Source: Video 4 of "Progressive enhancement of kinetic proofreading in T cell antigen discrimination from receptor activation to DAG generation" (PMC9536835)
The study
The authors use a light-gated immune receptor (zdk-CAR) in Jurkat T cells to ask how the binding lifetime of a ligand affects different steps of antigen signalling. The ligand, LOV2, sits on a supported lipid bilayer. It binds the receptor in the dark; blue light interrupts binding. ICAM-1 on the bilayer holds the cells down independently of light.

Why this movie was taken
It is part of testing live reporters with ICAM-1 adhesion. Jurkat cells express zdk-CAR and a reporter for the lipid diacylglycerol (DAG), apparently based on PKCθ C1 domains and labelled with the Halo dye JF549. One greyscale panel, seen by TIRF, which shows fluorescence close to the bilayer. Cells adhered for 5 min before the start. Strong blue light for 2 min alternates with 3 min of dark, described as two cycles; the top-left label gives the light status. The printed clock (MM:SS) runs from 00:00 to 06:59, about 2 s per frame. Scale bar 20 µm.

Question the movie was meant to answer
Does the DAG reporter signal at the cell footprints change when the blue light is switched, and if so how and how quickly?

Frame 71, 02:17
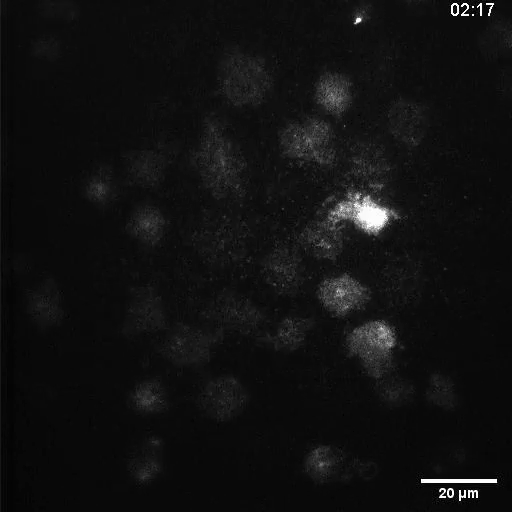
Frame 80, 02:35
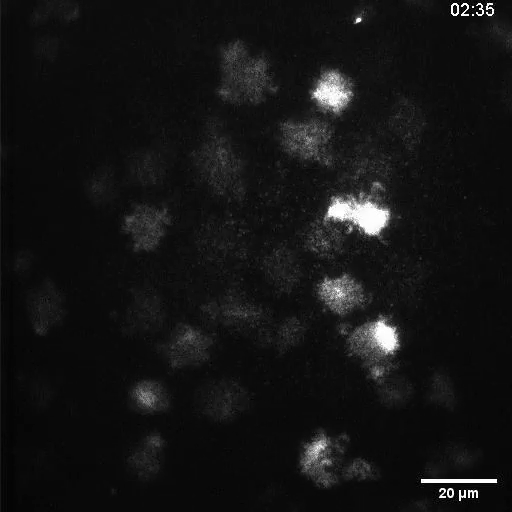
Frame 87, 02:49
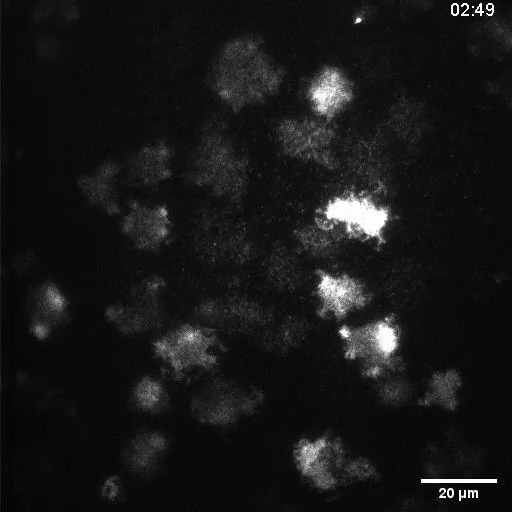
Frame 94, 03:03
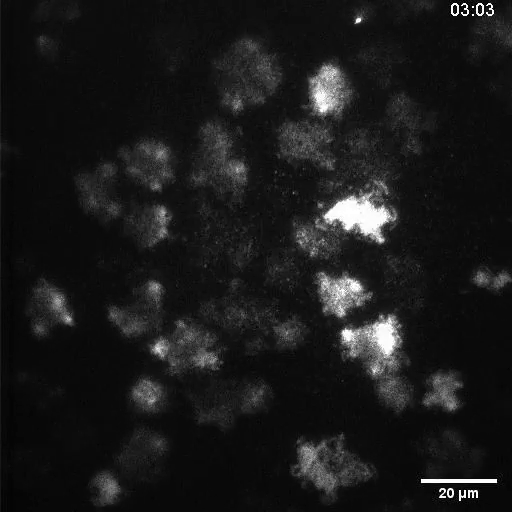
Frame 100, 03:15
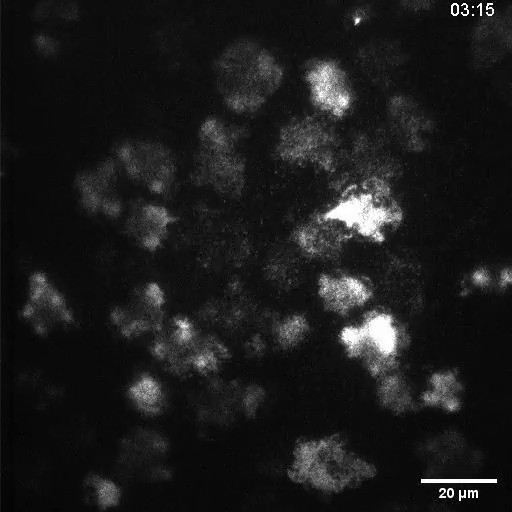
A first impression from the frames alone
Cells switch DAG off nearly together but on one by one, and the rise appears to run ahead of receptor loading. Seen: after light returns, reporter holds about 5 s, then falls in most cells at once (half by about 13-15 s, level by about 30 s). After light stops, onsets spread from about 20 to 80 s, with the field half-way at about 47 s. In the companion movies, on other cells, LOV2 and ZAP-70 are half-way to their end-of-dark level only at about 85-100 s. Inference: DAG may reach its plateau at partial receptor occupancy, each cell crossing its own threshold as ligand slowly recovers, while shutdown is set by a shared removal rate. Late contact, slow LOV2 reversion and expression differences could give the same spread, and the comparison is between different cells.

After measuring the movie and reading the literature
DAG starts later than receptor loading, finishes sooner
In one movie, most cell footprints turned the lipid signal DAG on later but more steeply than ligand loading measured in other cells of a companion movie, and the staggered switch-on was, relative to its slower pace, no more variable than the switch-off.

The decisive test, DAG and receptor occupancy in the same cells through time, cannot be run here. There is one DAG movie with one rise, and ligand loading comes from other cells.

What is seen: when blue light returns, the DAG reporter leaves quickly. It holds for about 5 s, and 29 of 32 footprints are half down within 20 s. The earlier fall of the same movie behaves alike. When light stops, no footprint is half up within 20 s; half-rise spans 32-72 s (10th to 90th percentile), and in 31 of 32 it is later than that footprint's half-fall. Some footprints are fragments of larger cells.

The contrast 'off together, on one by one' is weaker than it looks. Everything about the rise is slower and its spread grows in proportion: coefficient of variation 0.32 for the rise, 0.39 and 0.34 for the falls, with no detectable difference on a log scale in 24 footprints. Brightness, position and neighbours do not explain the order of half-rise.

'Ahead of receptor loading' is half right. DAG starts later: 27 of 32 footprints reach 20% after the LOV2 median of 27 s. It finishes sooner: 26 of 32 reach 80% before the LOV2 median of 104 s, and 27 of 32 reach half before 68 s. Several results narrow this. Per-region LOV2 medians are 60-61 s, leaving a gap of only 7-9 s; LOV2 regions vary as widely as DAG; mean DAG overshoots its end level; and Video 1 alignment is uncertain by a few seconds. The quoted 85-100 s belongs to ZAP-70, not LOV2.

The best explanation is a saturable, steep DAG step reading a slowly recovering ligand. A lagged linear readout fits poorly and a Hill readout well, with more parameters. The source already plots same-cell steady-state DAG flattening at low occupancy and uses a saturable model. The 2019 paper says slow LOV2 reversion limits the rise, occupancy and DAG both rise around 30 s, and cells of different occupancy have similar DAG. Slow re-formation of a LOV2-gated receptor and abrupt, delayed LAT condensation are also known.

Left as new is the crossing of the two time courses and the per-footprint onset spread. A private threshold for each cell is untested: single LOV2 regions reach the inferred level over 27-78 s, enough to produce the stagger with one common threshold. This is a modest kinetic illustration of a known saturable response.

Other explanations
1. Loading differs between cells, with one common DAG threshold. LOV2 regions reach 0.36 over 27-78 s (p10-90, 32 regions, noise included), about the DAG half-rise spread of 32-72 s. Sufficient by itself; 50% as main cause of the stagger.
2. Late contact or spreading. Median area 1.11-fold against 2.9-fold brightness; in the 11 footprints that spread, area did not consistently lead (median -1.3 s, p10-90 -18 to +42 s). A minority with late spreading is possible. The reporter itself sets the visible area, so no independent contact measure exists. 15%.
3. Saturation or depletion of the C1 reporter rather than of the pathway. Not excluded; brightness unrelated to half-rise (|rho| under 0.1). 25%.
4. Wells differing in LOV2 density, light dose or receptor level. Untested and able to account for a gap of 7-14 s. 35% as the reason for the half-time ordering of DAG and LOV2.
5. Neighbour signalling or uneven illumination. No spatial clustering of half-rise (Moran p 0.30), none with distance from centre (rho -0.02). But half-fall does depend on distance (rho 0.44, p 0.013, uncorrected), so light dose may shape shutdown in part. Under 5% for the rise.
6. ZAP-70 late because whole-footprint TIRF includes cytosol and bleaching. Puncta still rise at 84 s (19 of 22 regions usable) but their half-fall is 9 s, not the 25 s of the mean. Bulk ZAP-70 timing is unsafe; the puncta result keeps the order in other cells.

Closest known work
Nearest: PMC6488292 (Tischer and Weiner 2019, opened). Same receptor and DAG reporter: slow LOV2 reversion prevents acute stimulation, occupancy and DAG both rise around 30 s after light removal, cells with very different occupancy have similar DAG, DAG modelled as saturable. What is left as new: the later foot but earlier finish of DAG relative to LOV2, and the per-footprint onset spread with its unchanged relative width. The 2019 statement that both rise around 30 s also speaks against a large separation.
PMC8120804 (opened by passages): LOV2-gated receptor with fast release (0.88/s), slow re-formation (0.04/s, about 75 s), digital downstream activation. Not DAG.
PMC9718779 (opened by passages): LAT condenses abruptly after broad delays (mean 23 s). Per condensate, not per cell.
PMC3610635 (abstract only): model of ultrasensitivity in proximal TCR signalling.

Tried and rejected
Half-rise predicted by brightness, fold change or field position: no (|rho| up to 0.11). By footprint area: weak (onset rho -0.36, p 0.046 uncorrected; half-rise p 0.11). By that footprint's fall time: no (rho 0.24, p 0.19), which is against one cell property setting both edges. Spatial clustering: none. Linear lagged readout of LOV2: poor fit. Wider relative spread at switch-on: not found. First segmentation stopped without output, repeated in parts; oversegmented labels partly replaced in a check.

